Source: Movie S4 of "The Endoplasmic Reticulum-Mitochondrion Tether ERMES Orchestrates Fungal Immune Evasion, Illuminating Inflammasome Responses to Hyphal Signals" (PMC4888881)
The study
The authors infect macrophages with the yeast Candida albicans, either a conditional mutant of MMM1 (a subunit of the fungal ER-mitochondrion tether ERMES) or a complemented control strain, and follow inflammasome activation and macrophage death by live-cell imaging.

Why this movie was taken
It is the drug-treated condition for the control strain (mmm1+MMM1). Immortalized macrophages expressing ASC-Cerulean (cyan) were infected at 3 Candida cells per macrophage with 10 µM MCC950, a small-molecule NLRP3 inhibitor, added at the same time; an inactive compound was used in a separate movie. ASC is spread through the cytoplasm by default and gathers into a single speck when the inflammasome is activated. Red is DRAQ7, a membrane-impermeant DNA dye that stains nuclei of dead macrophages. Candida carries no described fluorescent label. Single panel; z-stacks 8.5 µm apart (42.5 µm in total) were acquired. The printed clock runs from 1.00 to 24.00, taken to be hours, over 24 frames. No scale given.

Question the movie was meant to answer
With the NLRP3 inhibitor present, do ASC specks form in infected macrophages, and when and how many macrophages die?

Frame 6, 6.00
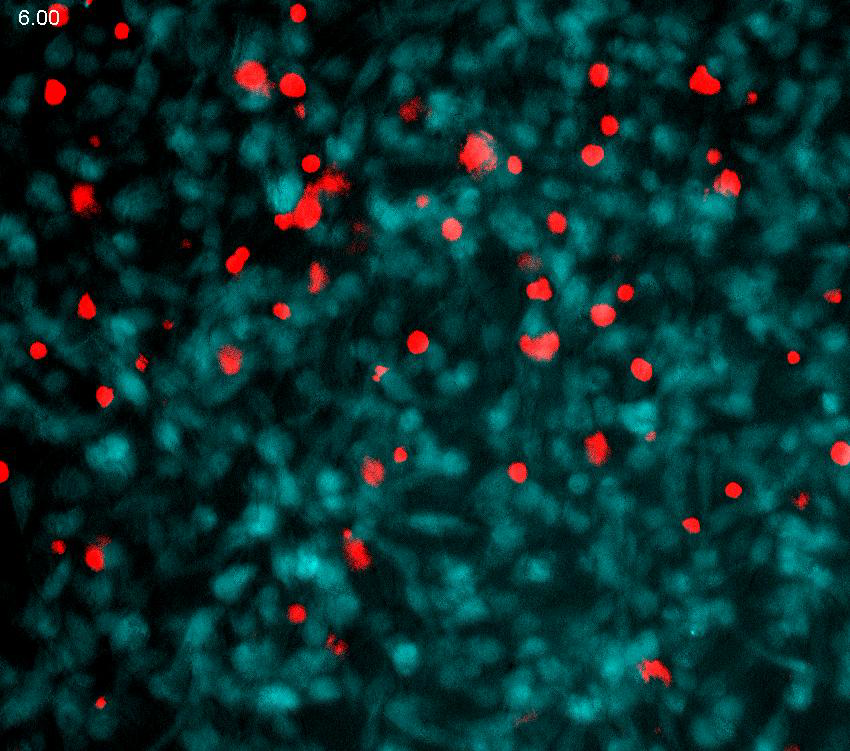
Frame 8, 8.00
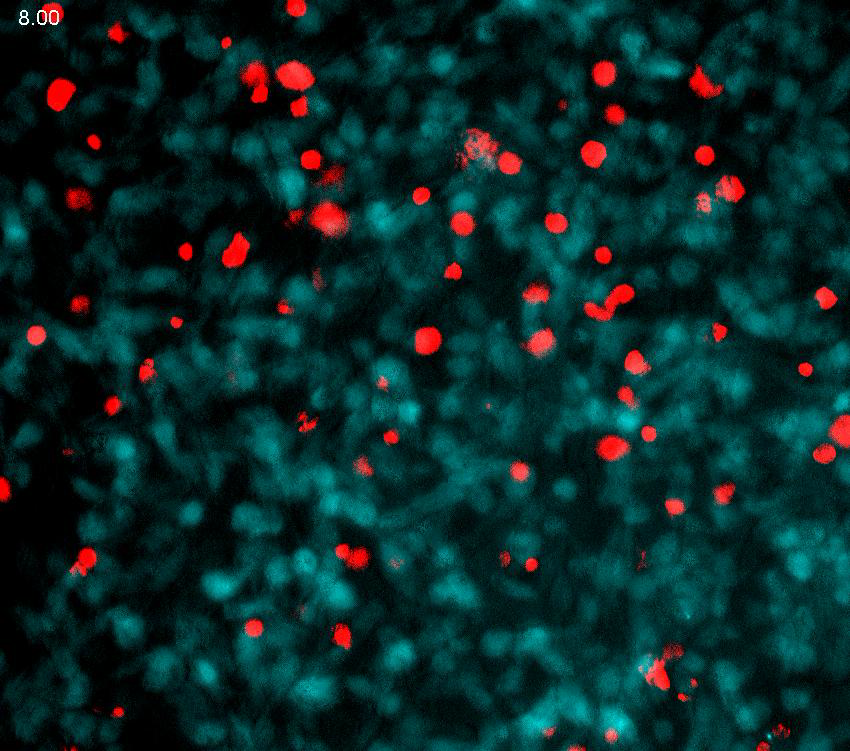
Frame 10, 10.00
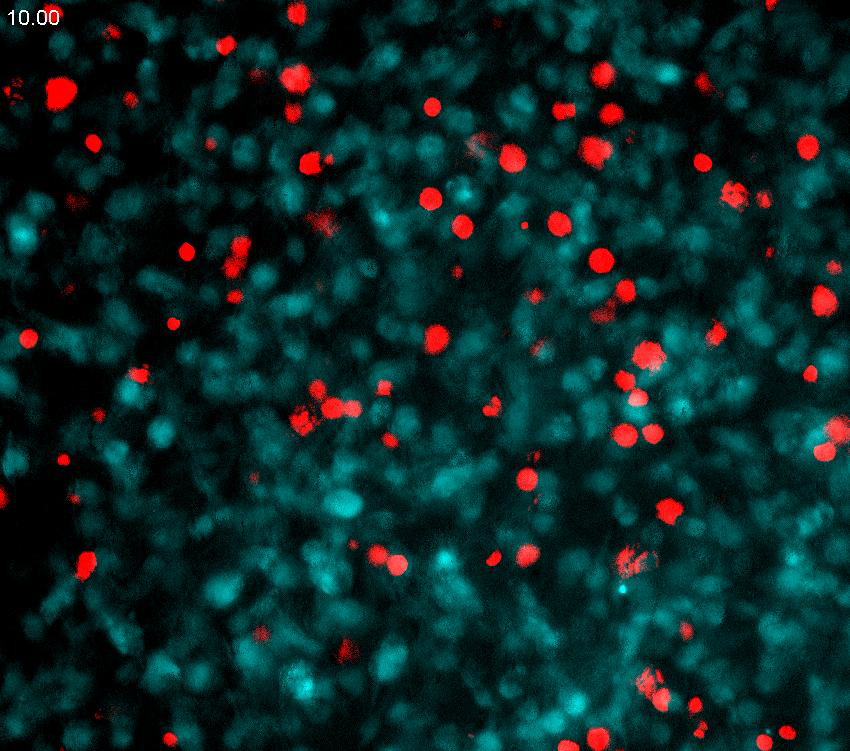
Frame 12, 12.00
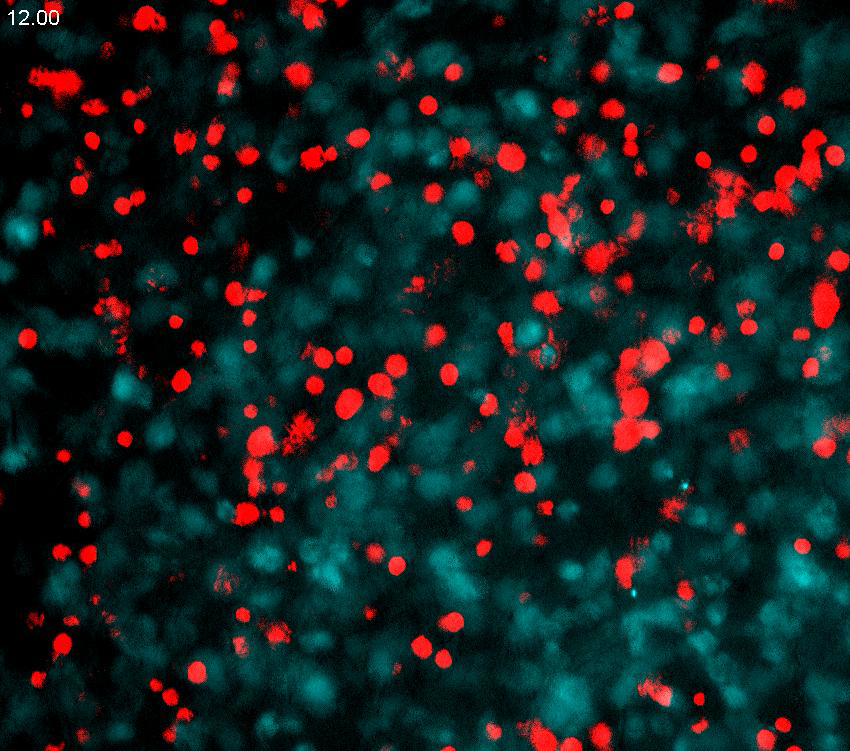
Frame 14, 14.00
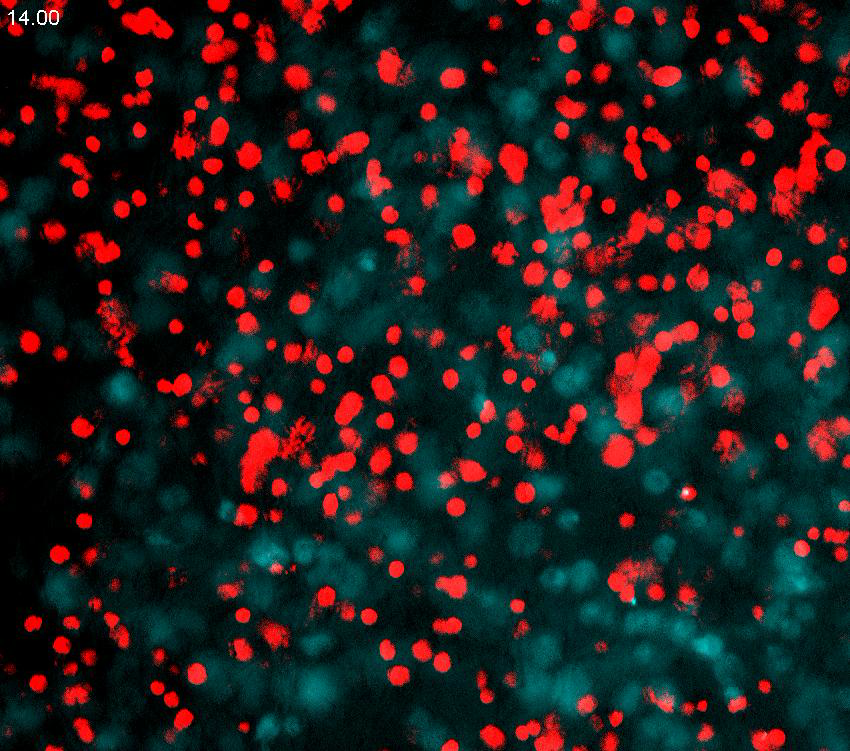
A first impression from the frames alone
The layer stops moving hours before most macrophages lose membrane integrity. Cells and corpses are reshuffled between early hours, but by 7-8 h many dead nuclei keep their positions and by 12 h the arrangement is nearly fixed, while many cells still hold diffuse ASC. Arrest therefore precedes lysis and may be an earlier sign of the late process than DRAQ7. By inference, an invisible hyphal mesh could trap the layer or energy depletion could stop motility first. The notes report later arrest with the mmm1 mutant under MCC950, where death is also later, which would fit a fungal cause.

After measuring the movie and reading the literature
Infected macrophages slow down before most die
In this movie, macrophages infected with Candida, and the dead cells among them, slow down from about 4-5 hours and are nearly fixed by 10-12 hours, before most become leaky; slowing also appears without the inflammasome drug and about 8 hours later with a slow-growing fungal mutant, but its cause was not tested.

What cannot be tested comes first: hyphae and ASC cells are never shown together, no movie lacks live fungus, and nothing measures energy. The slowing is seen; its cause is inferred.

When Candida is growing through this macrophage layer, cells first crawl past one another, so an hour later the picture is unrecognisable. In Movie S4 this fades long before most cells leak. Hour-to-hour similarity of cyan, DRAQ7-negative areas stays near 0.16 for three intervals, jumps to 0.38 between 4 and 5 h and climbs to 0.79 by 10-11 h; a displaced-image null stays at zero. Dead nuclei, measured separately, behave alike: almost none keep their place before 4 h, a third do at 4-6 h, two thirds of 60 at 7-8 h, 83% of 214 at 13-14 h. Only about 75 of 345 countable nuclei are DRAQ7-positive at 10 h. Drift was removed and sharpness is flat. The first reader was right in substance, but slowing starts at 4-5 h and is graded, and many living cells still shift at 8-12 h.

Slowing recurs in 5 of 5 other movies, cleanly timed in 4. S3, without inhibitor, keeps S4's timetable, so MCC950 is not needed. Both mmm1 ASC movies slow at about 12-14 h, S6 only partly and with death rising alongside; both also dip at 9-10 h, which may be a shared disturbance. In bright field, S2 macrophages become lodged among hyphae from roughly 8 to 15 h while death rises near 19 h. S1 stops near 6 h, exactly when focus changes, so it is no clock.

I favour restraint by a hyphal mat (55%). Intrinsic arrest of hypha-filled cells is not separable (20%). Energy loss is a weaker primary cause, as slowing begins about six hours before the death wave and while CFU has hardly risen, though glucose starvation is reported to govern later killing. Two tests went against or failed to help: corpses move only weakly together, and early arrest predicts local death in S4 (rho 0.37) but not S3 (-0.12). Arrest precedes lysis in the population; it is not shown to be a step in dying.

The figures viewed (2, 3, 4, 6) plot specks, death and CFU, not motility; the Fig S7 images and full Discussion were not seen. The nearest paper opened, PMC5715939, reports migration halved in preformed Candida biofilms. What remains new is the timing: slowing arises during infection, hours before most death, later with a slow-hypha mutant, and persists under NLRP3 inhibition, in one movie per condition. The authors' unpublished bright-field channel could test the cause.

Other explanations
1. Cell-intrinsic arrest of infected macrophages (hypha-stuffed, frustrated phagocytosis, toxin injury). About 20%. For: same strain dependence; early hyphae are intracellular. Against: does not alone stop corpses, unless corpses move only because live cells push them. Not separable here.
2. Loss of motility through energy or glucose loss. About 15% as main cause. For: glucose starvation drives later death in this system. Against: onset at 4-5 h is about 6 h before the death wave, and control-strain CFU is only about 1.5-fold at 6 h (Fig 2F). Glucose and ATP were not measured. 
3. Instrument or display artefact. About 5-10%. Against: shifts removed, sharpness flat, null near 0, strain-dependent timing. For: S5 and S6 share the 9-10 h dip, suggesting a common disturbance; S1 stops (corpses kept over 15 min 0.64 to 0.97, over 1 h 0.10 to 0.74 near 6-7 h) just as focus and contrast change abruptly. True frame intervals cannot be checked beyond the printed clock.
4. Early reshuffling is medium flow. Unlikely: no common shift, and bright field at 15 min shows crawling, shape-changing cells; loose corpses may float.

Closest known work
Nearest: PMC5715939 (opened in passages): J774.1 macrophage velocity is reduced up to 2-fold inside preformed C. albicans biofilms, also with glycosylation mutants, so physical structure is suggested. Same: migration falls in a hyphal network. Differs, and left as new: slowing that develops during infection, timed against death, with corpses, an NLRP3 inhibitor and a slow-hypha mutant.
PMC7433900 (opened in passages): Phase I specks tied to hyphae, later wave and death tied to glucose depletion; the passages returned contain no motility measure.
PMC3305454, PMC8053999, PMC3430961 (search abstracts only): early migration to Candida independent of hyphae; macrophages folding hyphae; hyphae blocking macrophage division. None describes layer arrest in its abstract.

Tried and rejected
Patch tracking of single cyan cells at 1 h: early matches equal null, so no speeds.
Local prediction of death: in S4, 72-px blocks arrested earlier at 4-8 h later gained more red (rho 0.27 for 8-12 h, 0.37 for 8-14 h), but brightness correlates too (-0.24); S3 does not repeat it (0.03, -0.12). 1 of 2 movies: not supported as an early sign of death locally; p values ignore spatial dependence.
Shared-displacement test for a linked mat: weak, few pairs.
S1 as a 15-min clock: rejected for the focus change at onset.
Speck detector is a simple threshold and counts debris (10-29 in early S4).

